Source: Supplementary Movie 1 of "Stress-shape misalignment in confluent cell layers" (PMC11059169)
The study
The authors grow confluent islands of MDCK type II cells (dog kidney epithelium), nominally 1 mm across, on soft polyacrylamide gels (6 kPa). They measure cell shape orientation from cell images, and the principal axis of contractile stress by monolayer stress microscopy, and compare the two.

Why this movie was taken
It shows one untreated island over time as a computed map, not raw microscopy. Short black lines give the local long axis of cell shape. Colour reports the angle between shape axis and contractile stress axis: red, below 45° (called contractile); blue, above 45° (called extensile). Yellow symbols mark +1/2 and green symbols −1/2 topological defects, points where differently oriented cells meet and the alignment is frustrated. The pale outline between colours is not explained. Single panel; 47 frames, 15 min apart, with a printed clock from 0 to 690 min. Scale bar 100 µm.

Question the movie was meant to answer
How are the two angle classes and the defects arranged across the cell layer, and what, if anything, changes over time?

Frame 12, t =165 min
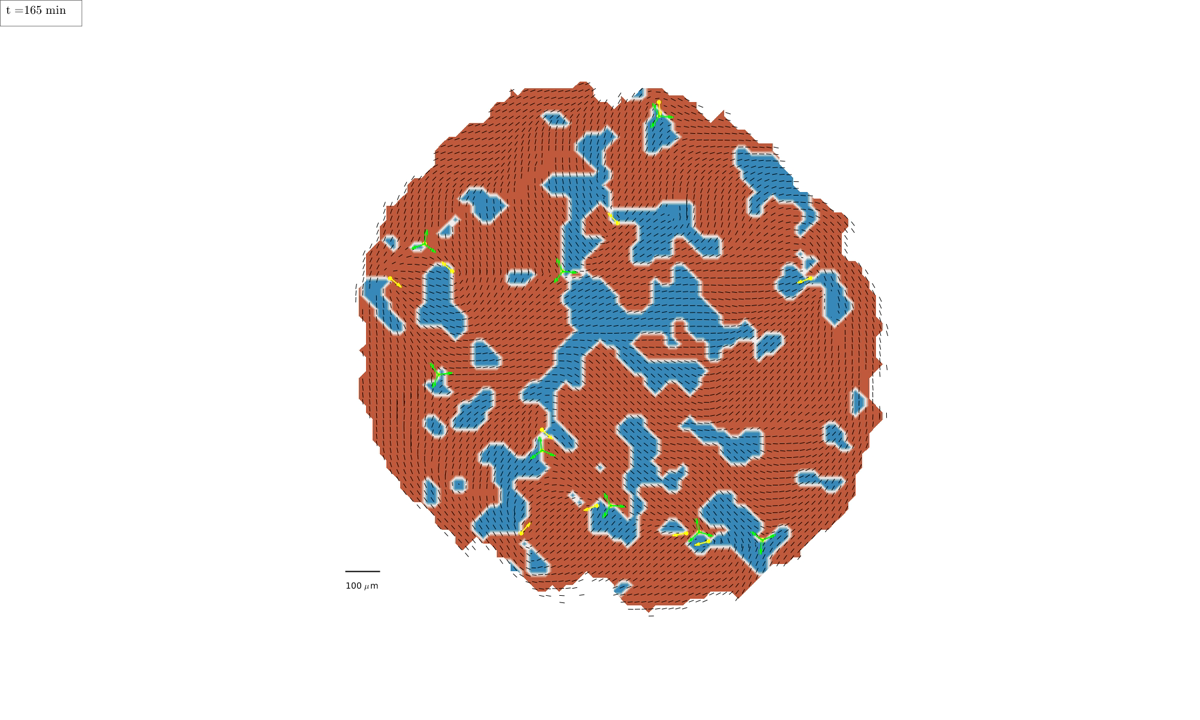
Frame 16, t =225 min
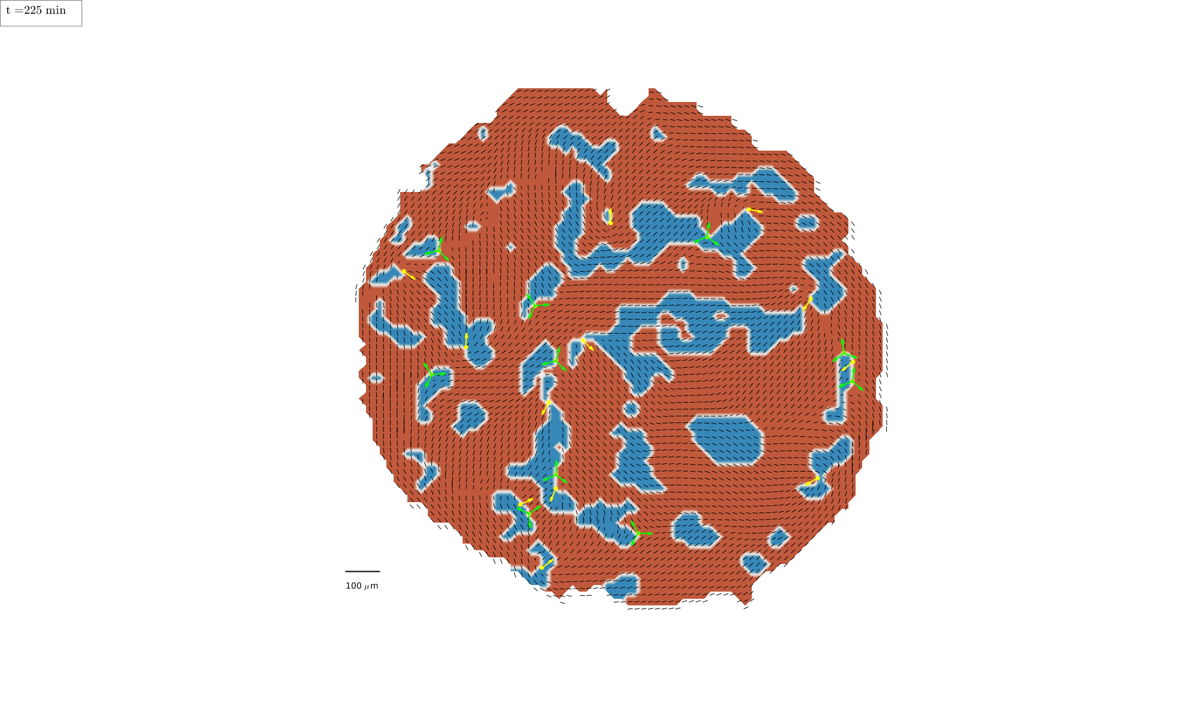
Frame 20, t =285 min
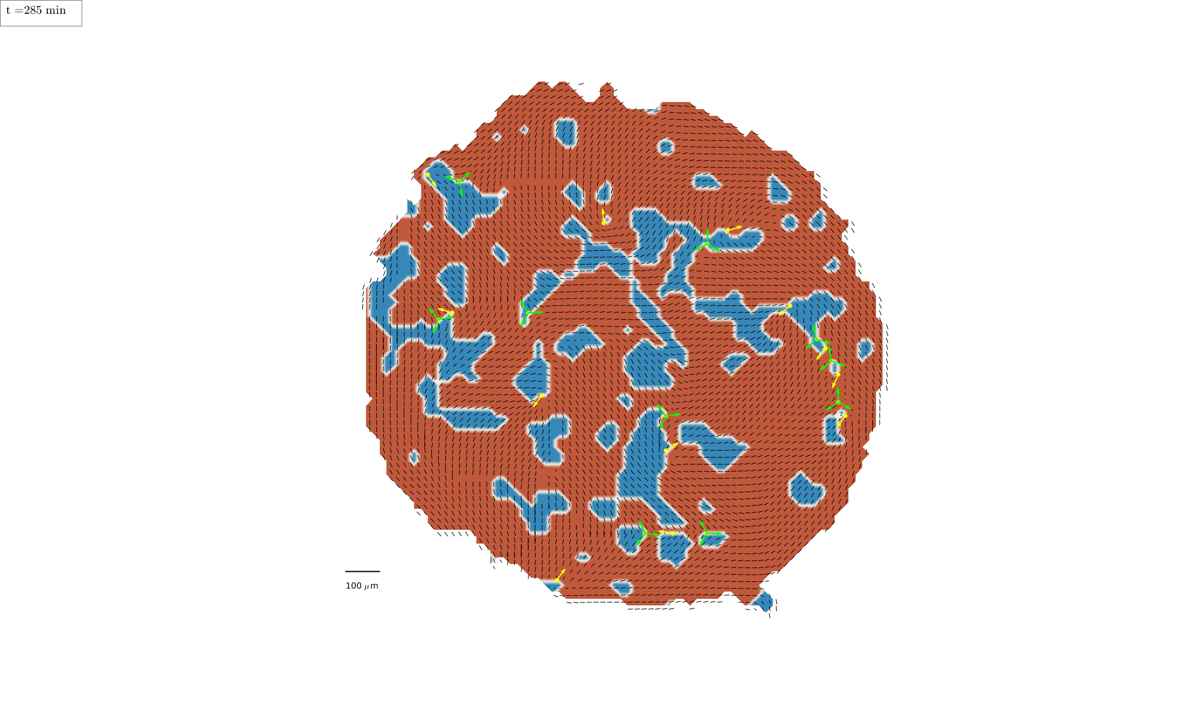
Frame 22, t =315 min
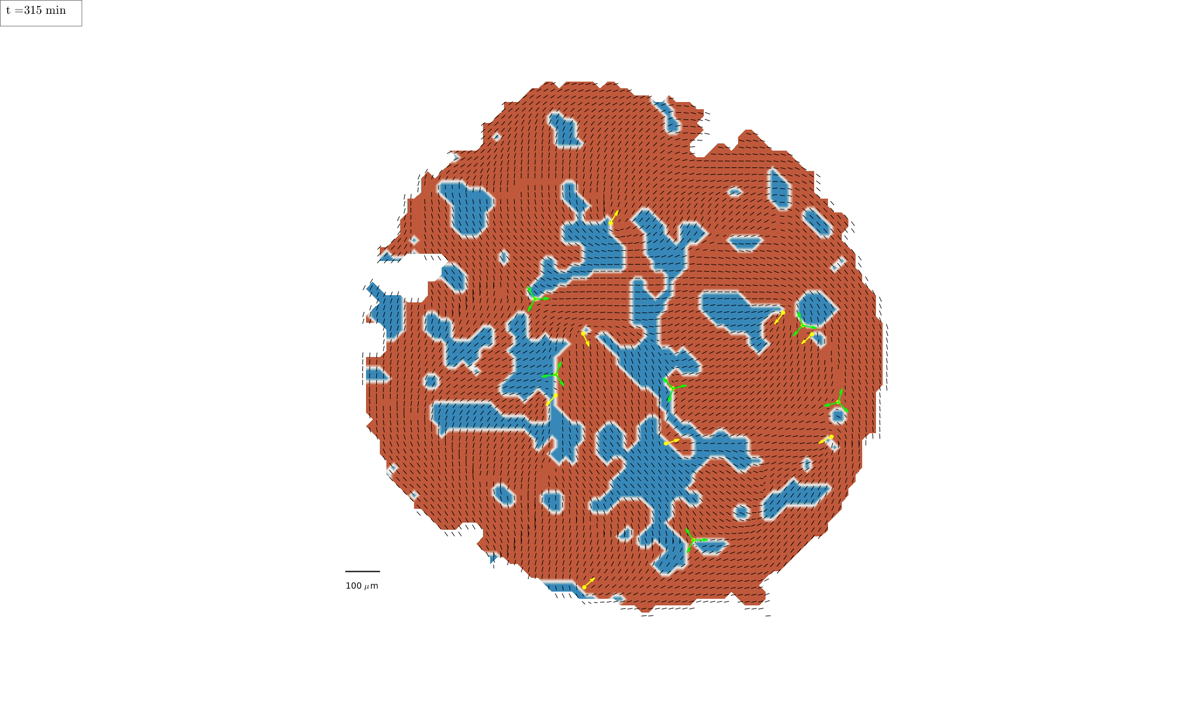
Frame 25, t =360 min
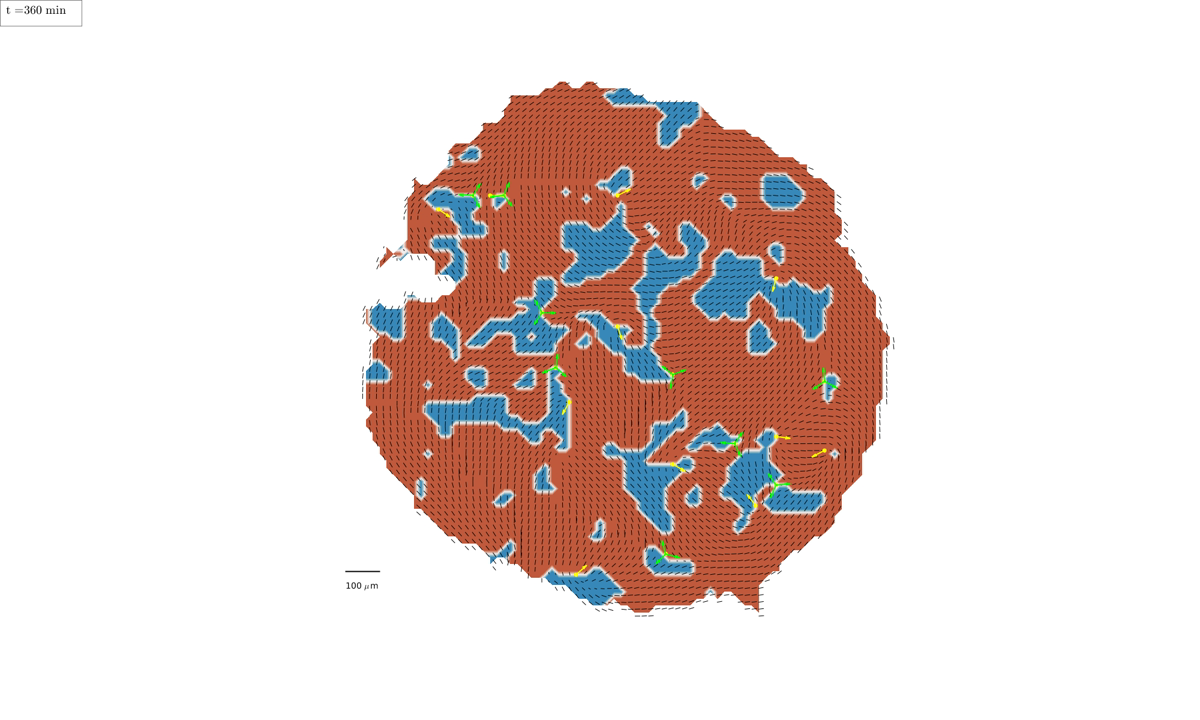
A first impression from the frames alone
A sign-specific scaffold of recurring defect sites under the flickering map. Seen by eye: four sites keep being reoccupied by the same sign. They are the top +1/2 (about 165-525 min), a -1/2 left of centre (about 165-600 min, shifting by roughly 100 µm), a +1/2 below the seam (intermittent from about 195 min, steady 510-690 min) and a -1/2 at the central band's lower end (mostly 315-600 min). Going round them the sign alternates, and three neighbouring gaps are each very roughly 300-350 µm. The notes treat these mostly as separate local events. Inference: a slowly changing large-scale shape pattern, with left-flank cells steep and centre-right cells flatter, may fix where frustration sits and of which sign, while weak pairs flicker around it. The similar spacing may be chance with so few sites.

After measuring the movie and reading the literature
Defect sites recur for hours, then fade
In this one island, points where cell alignment breaks down tend to reappear with the same sign near the same place for about three hours, as expected if the cell-orientation pattern simply changes slowly; no memory of place is detectable at five hours, and the proposed regular spacing of the sites is not there.

First, what failed or could not be run. Only one cell island is available, so repetition across islands is untested. The proposed spacing fails: gaps are 334, 442, 391 and 625 µm, one of four in the 300-350 µm range, and +/- pairs show no preferred distance beyond close pairing. The time-averaged shape field has a defect at none of the four sites. That gaps in occupancy are only missed detections is not shown: 11 of 25 unmarked frames still wind with the right sign nearby, against 86 of 300 at random places (p = 0.12).

What is seen. All four named sites exist. Within 30 px, the top site held +1/2 in 27 of 47 frames (-1/2 in 5), the left site -1/2 in 25 (+1/2 in 4), the site below the seam +1/2 in 29 (-1/2 in 11, all early) and the central band's end -1/2 in 21 (+1/2 in 2). They are a selection: other sites are as strong. Over the whole island, same-sign defects coincide in place about six times more often than in rotated frames at 15 min and about 2.5 times at 3 h; opposite signs stay near chance. The 3 h excess appears in 7 of 8 sectors for +1/2 and 6 of 8 for -1/2. At 4 h the range includes chance and at 5 h nothing is detectable. This is a memory of about three hours, not a scaffold lasting the movie, though a weak remainder is not excluded.

Explanation. Cell orientation here changes slowly: correlation 0.49 at 3 h and 0.39 at 5 h. Surrogate fields that keep only that slow time course, matched for defect density, give top sites occupied for 22.4 ± 1.5 frames against 23.5 in the data, with similar sign bias. The data stay slightly more persistent at 15 min and 3 h. Slow orientation is therefore enough for most of the effect; what makes it slow is untested. A small excess of true returns is possible.

In print. The source paper plots this slow decay over 11 islands in Fig. 3b and reports stationary defects in LP-9 cells. It does not map MDCK sites by sign in the figures and pages viewed. What remains new is small. In the simulation -1/2 positions last longer than +1/2, while in this island the two are alike; +1/2 motion is too noisy to say why.

Scale caution: the printed bar gives a 1.73 mm island, not 1 mm.

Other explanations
1. Fixed scaffold (substrate, boundary or lasting cell cluster pins defects): about 0.07. For: below-seam + lasts to the last frame (frames 33-47). Against: no detectable excess at 5 h; that same site carried - in 11 frames before 285 min; 0 of 4 sites in the mean field. A weak scaffold is not excluded by the bootstrap ranges.
2. Regular alternating lattice of 300-350 µm: about 0.03. Against: 1 of 4 gaps in range; +/- correlation flat beyond about 125 µm. Close +/- pairing is ordinary.
3. Chance: rejected for same-sign clustering (z 29 at 15 min and 8 at 3 h). Selection by eye does apply to the choice of these four sites.
4. Grid artefact of the defect finder: about 0.05. Methods map cells to a coarse lattice and interpolate, which could jitter positions. A fixed grid should not prefer a sign or lose memory by 5 h. Not tested directly, as no raw cell outlines are available.
5. True repeated nucleation at one place, beyond slow drift: about 0.1. The residual -- excess at 4-8 frames and the unproven flicker leave room.

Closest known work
Nearest opened: PMC11059169 (source). Same: slow MDCK orientation memory (Fig. 3b) and defects that stay put (LP-9). Left as new: only the sign-resolved positional memory of MDCK defects in one island, which largely follows from Fig. 3b.
PMC10837480 (opened at passages): defect detection in epithelia; winding number gives false positives, +1/2 defects move forward and backward; no lasting sites in the passages read.
PMC10019763 (not opened, abstract opening only): most +1/2 defects self-propel in myoblasts. PMC13469578, PMC11459176 (not opened): nematic order and defects in monolayers.
Eight searches found no such recurrence map; the index did not return the classic MDCK defect papers, so this is weak evidence of absence.

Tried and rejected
Shared 300-350 µm spacing (1 of 4 gaps). Time-averaged field as scaffold (0 of 4 sites). Recurrence at 5 h or later (not detectable). Gaps as missed detections (11/25 versus 86/300, p = 0.12). Unmatched surrogate (twice the defects), replaced by a density-matched one. Large winding loops pick up neighbouring defects. +1/2 self-propulsion: -0.6 ± 1.8 µm along the order gradient, 0.2 ± 1.8 along the symbol axis with the simulation as positive control; too noisy to decide. A loose yellow threshold caught boundary pixels and was replaced.

